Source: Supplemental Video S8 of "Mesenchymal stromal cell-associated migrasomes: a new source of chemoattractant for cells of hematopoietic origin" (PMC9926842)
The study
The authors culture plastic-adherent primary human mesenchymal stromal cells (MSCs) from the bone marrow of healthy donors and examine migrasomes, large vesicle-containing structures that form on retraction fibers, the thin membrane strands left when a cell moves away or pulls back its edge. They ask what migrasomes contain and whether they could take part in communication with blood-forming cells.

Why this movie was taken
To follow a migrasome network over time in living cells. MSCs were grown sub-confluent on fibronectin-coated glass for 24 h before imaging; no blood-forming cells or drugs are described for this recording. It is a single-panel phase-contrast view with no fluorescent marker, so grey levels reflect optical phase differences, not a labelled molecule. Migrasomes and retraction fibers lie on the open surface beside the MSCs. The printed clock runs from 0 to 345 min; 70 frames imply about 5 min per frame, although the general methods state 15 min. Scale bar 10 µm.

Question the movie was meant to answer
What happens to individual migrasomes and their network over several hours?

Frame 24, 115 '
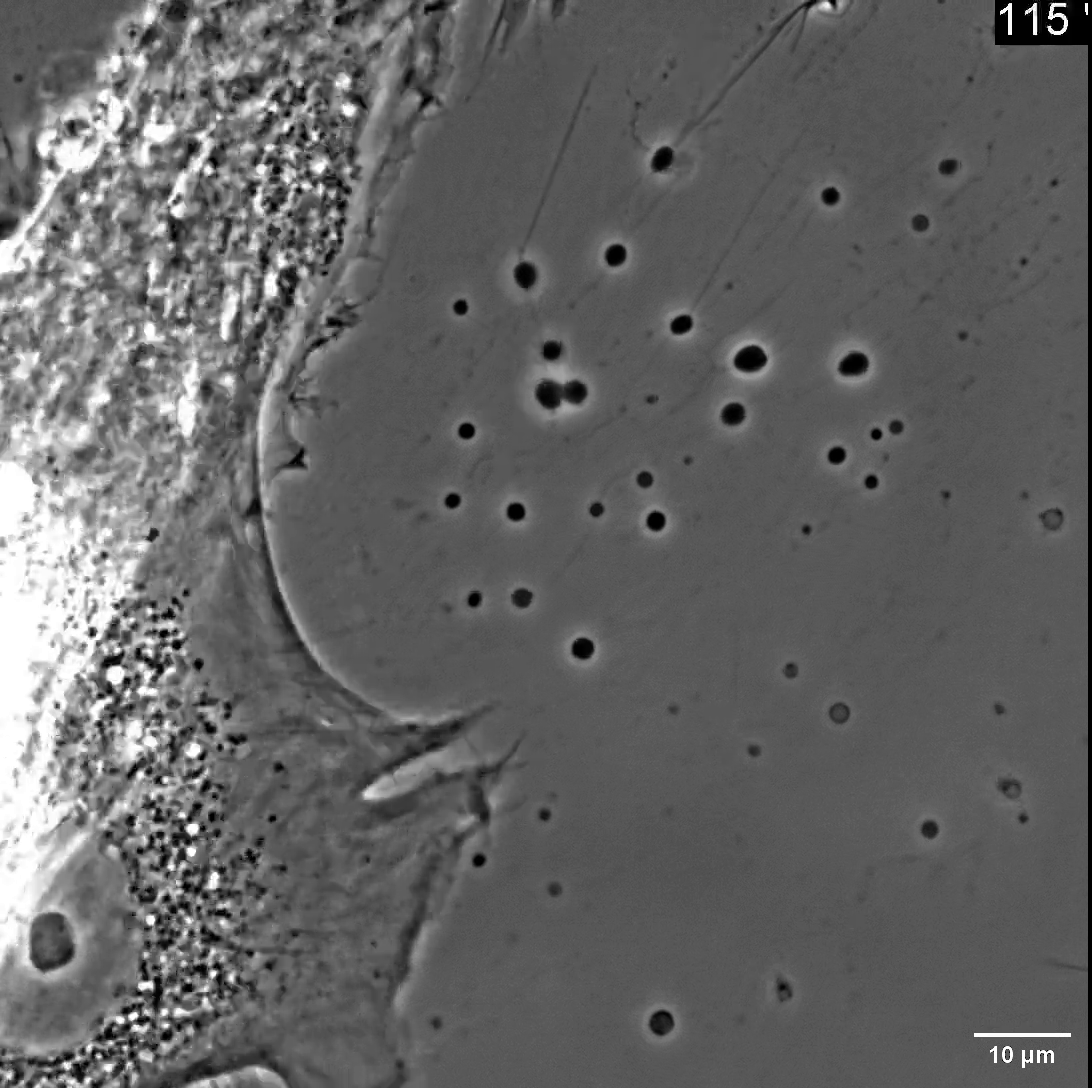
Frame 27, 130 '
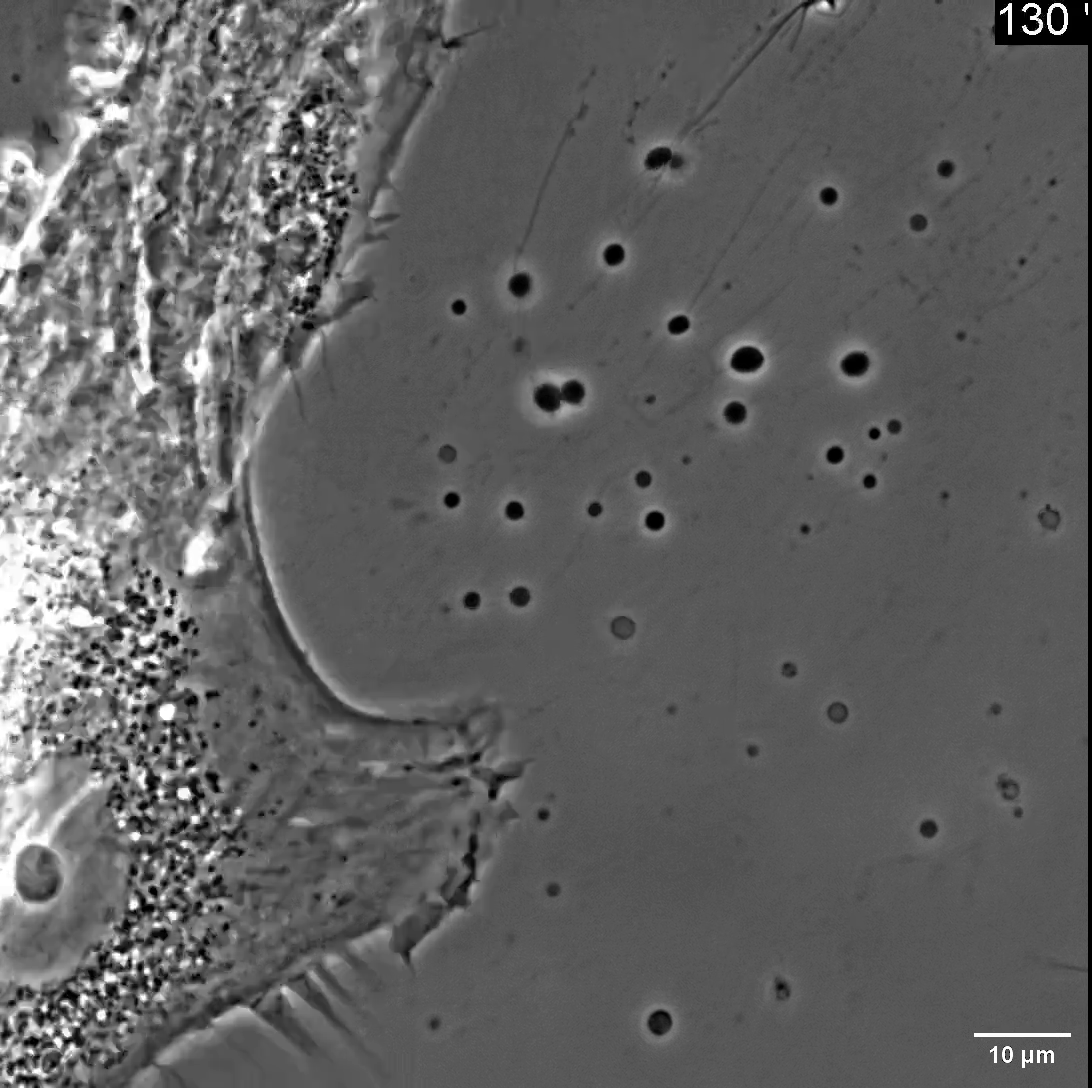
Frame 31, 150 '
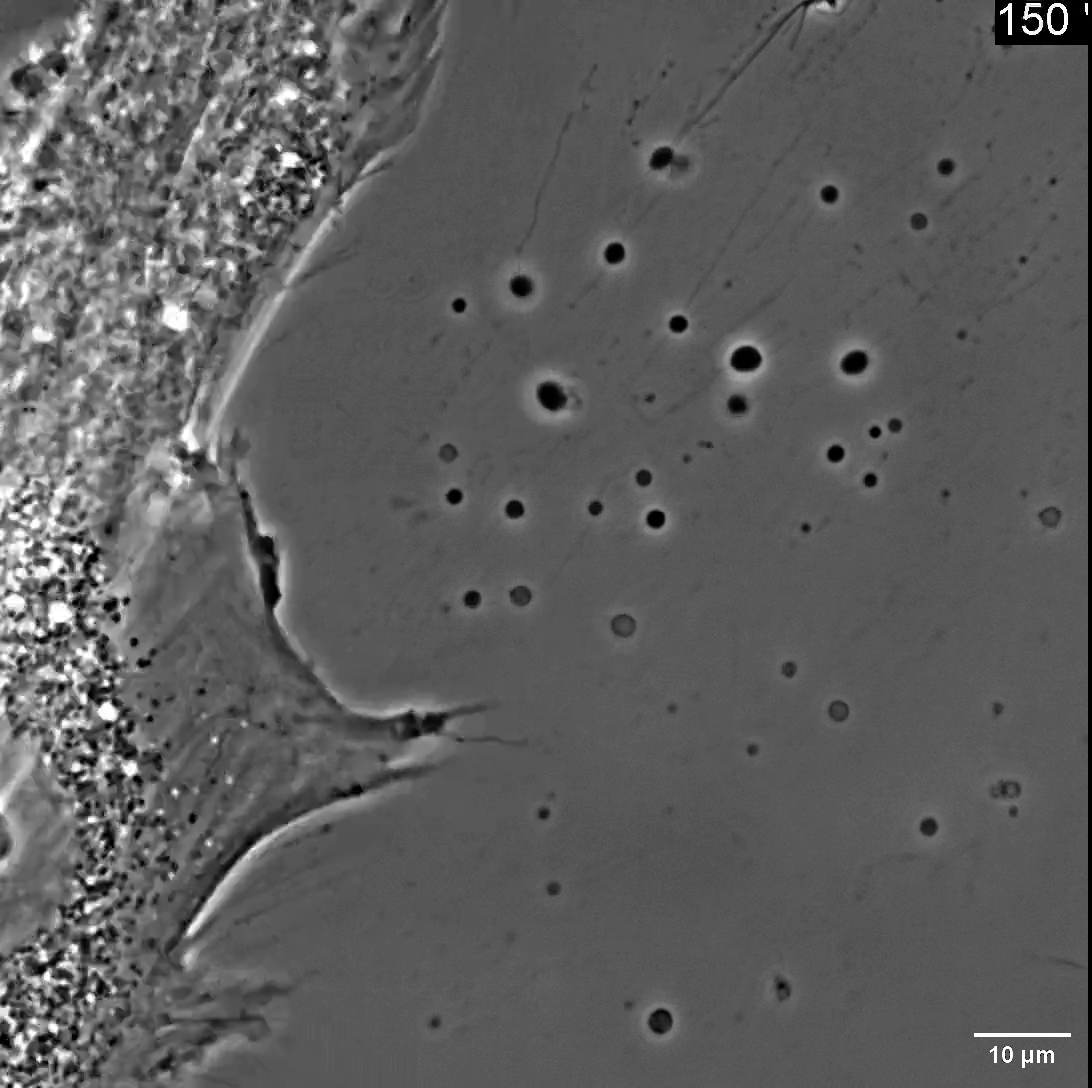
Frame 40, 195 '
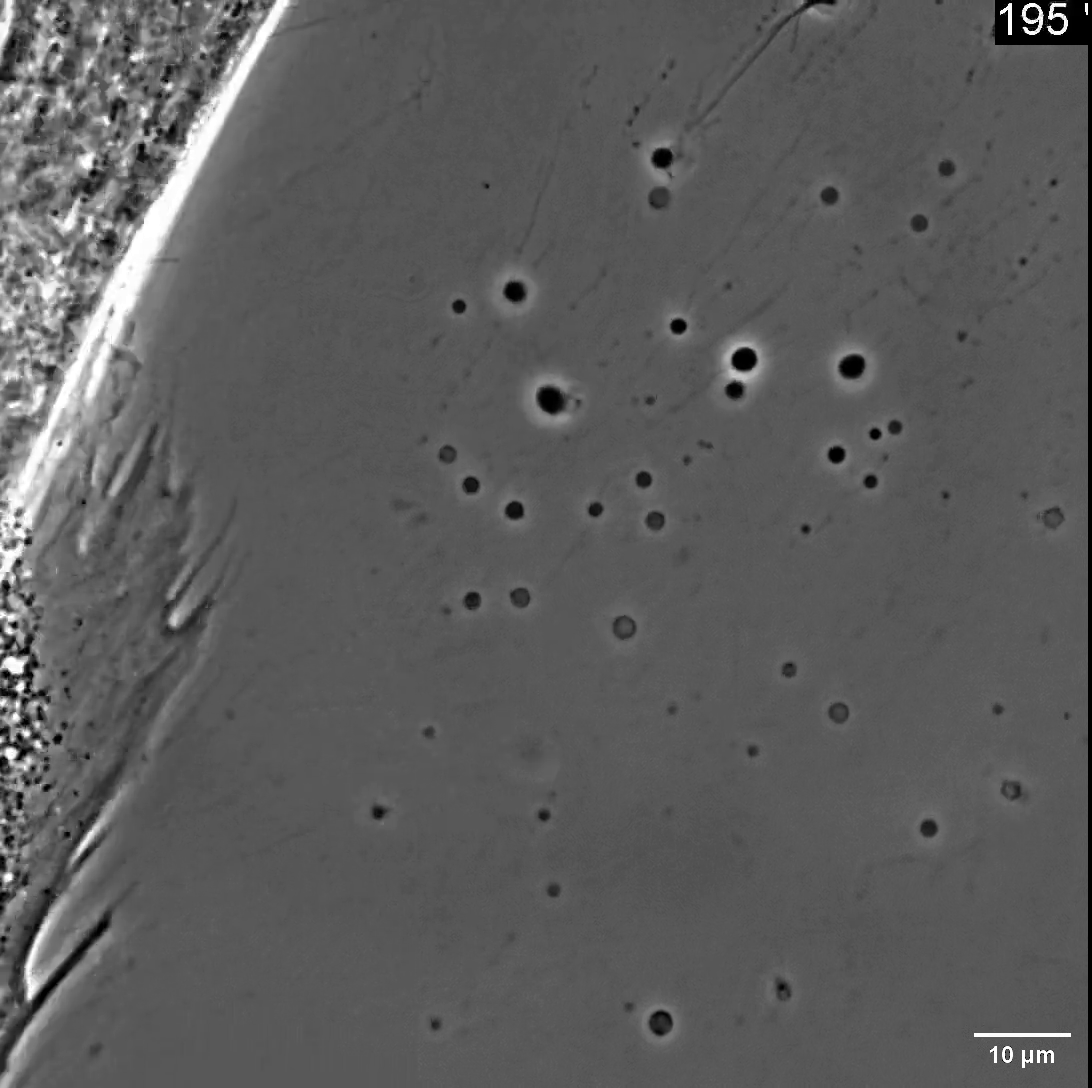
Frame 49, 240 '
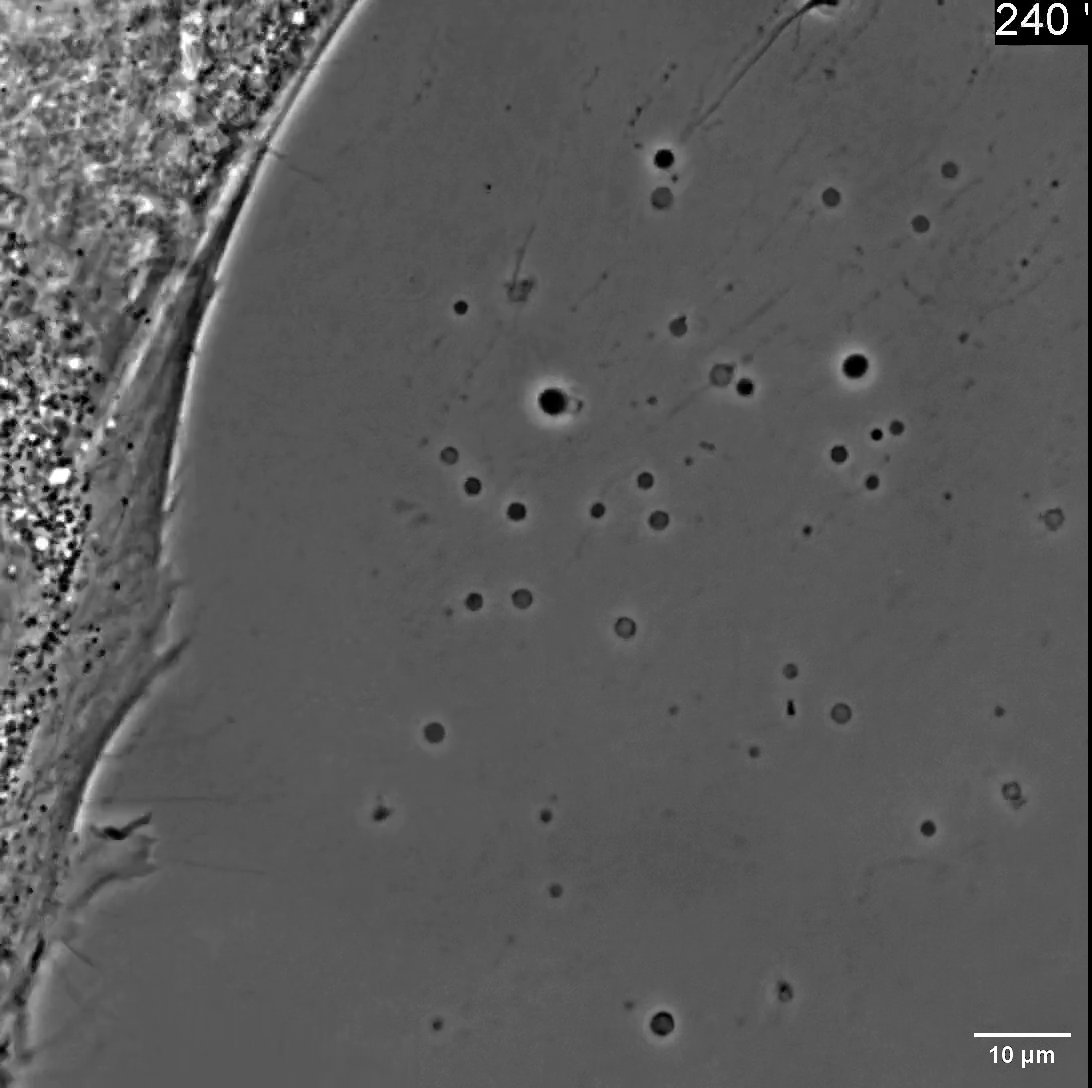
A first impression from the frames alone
A newly exposed dense body disappears where a spike from the same margin reaches it about 10-20 min later. Seen: a compact round body about 1 µm wide is absent beside the sheet at 155 min. It lies alone just outside the margin at 165 and 175 min in the same place. At 185 min it is gone, and a thin spike from the sheet ends almost exactly where it sat. No shell remains. Established: migrasomes left by one cell can be taken up by others. Inference: a stromal cell may shed a body and recapture it within minutes. If so, the final network is a balance of deposition and retrieval, and counts of surviving migrasomes underestimate production. This body is separate from the bead on the tail's track and the notes do not follow it. A settled particle knocked loose by the spike is the main alternative.

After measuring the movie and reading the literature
Vanishing speck was gone before the spike came
In the one event examined, a one-micrometre dark speck beside a stromal cell was already gone one frame before the cell's spike appeared, and a speck of the same size and darkness turned up 27 micrometres away in that same frame, so a loose particle that moved fits better than a cell taking back a body it had shed.

The first reader proposed that a stromal cell sheds a dense body and recaptures it with a spike. The test that matters is whether the spike touches the body. It does not, and the finer test, faster imaging with a membrane label, cannot be run on this movie.

What is seen is a single event. A body about 0.9 µm wide appears beside the lower sheet between frames 32 and 33, is present in all four frames 33-36, and is gone afterwards. It moves only with the resident beads, so it was resting on the glass.

The reader's sheets showed only alternate frames. The skipped frame 37 shows the site already empty, with no cell signal within 5.9 µm. The spike appears one frame later, passes about 1.5 µm from the old position, and is gone by frame 39. The reader's own refutation criterion, that the body leaves before the spike arrives, is met for the spike that was named.

Where the body went is less certain but has a likely answer. In frame 37 a body with the same area and nearly the same darkness appears 27 µm away in open ground, creeps about 0.7 µm, and is gone by frame 39. Of 288 isolated-body measurements in frames 28-43, only four match in size and darkness, all at these two sites. Across 70 frames the best template matches are there too, one site after the other and never both. A resident bead scores nearly as high, so shape alone does not prove identity. I infer one loosely attached particle or detached vesicle that came off and re-settled. What it was, where it came from and what freed it are untested.

Some evidence leans the other way. The sheet lay near the site at 155 min, its edge came within about 1.6 µm at frame 34, and a protrusion within about 2.7 µm at frame 36. Spikes can come and go between frames. An unseen contact could therefore have freed the body, or conceivably taken it up with a look-alike arriving by chance; I give shedding with recapture 0.04.

In a co-culture movie with no stromal margin in view, dense bodies also come and go. The source paper already reports migrasomes detaching in this very movie (Fig. 5C) and uptake by leukaemia cells (Fig. 5K). Uptake of migrasomes by nearby cells is reviewed in PMC9023195, and clearing of 1 µm particles by spreading cells is shown in PMC5691206. The suggestion that counts of surviving migrasomes underestimate production through recapture gains no support from this event. It should be dropped.

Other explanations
1. Shed and recaptured (first reader): 0.04. For: sheet near the site at 155 min; spikes can form and vanish within one interval (frame 38's is absent at 37 and 39). Against: the visible spike is late and 1.5 µm off; the edge came within about 1.6 µm at frame 34 without taking the body; the matching body outside the cell would be coincidence. 
2. Two unrelated particles, first simply washed away: 0.12. For: floaters are common. Against: matching size and depth and exact hand-over in time. It also gives no support to recapture. 
3. Other, including unseen uptake of a settled particle that was never shed: 0.04. 
Within the best reading, not separable: freed by an unseen spike, or by flow; a true migrasome that detached, or debris. No fibre joins body and sheet. 
4. Focus, drift or decode fault: rejected for the body, constant in size over four frames, moving with resident beads that stay visible before and after.

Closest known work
PMC9926842 (source, opened): detachment of migrasomes in this same movie; same kind of loss, no recapture claimed. PMC9023195 (opened, passages): review saying released migrasomes are taken up by surrounding cells or rupture; no retrieval by the shedding cell in the passages returned. PMC5691206 (opened, passages): spreading cells clear 1 µm particles, internalisation about 2 min; edge uptake of such bodies is ordinary, but no contact is seen here. PMC11081009 (opened, passages): nothing on recapture. Left as new after these: nothing that the movie supports.

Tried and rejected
Drift or focus as cause of loss: rejected with whole-field drift and three resident beads (an earlier attempt in a check used wrong bead positions and returned nothing). Movement toward the spike: none seen, the body is still for four frames. Base rate of transient bodies: a check returned nothing; a check ran but fails its positive control, since it misses the target. Margin tracking by halo in a check saturates at its window limit in several frames, so a check was used for distances.

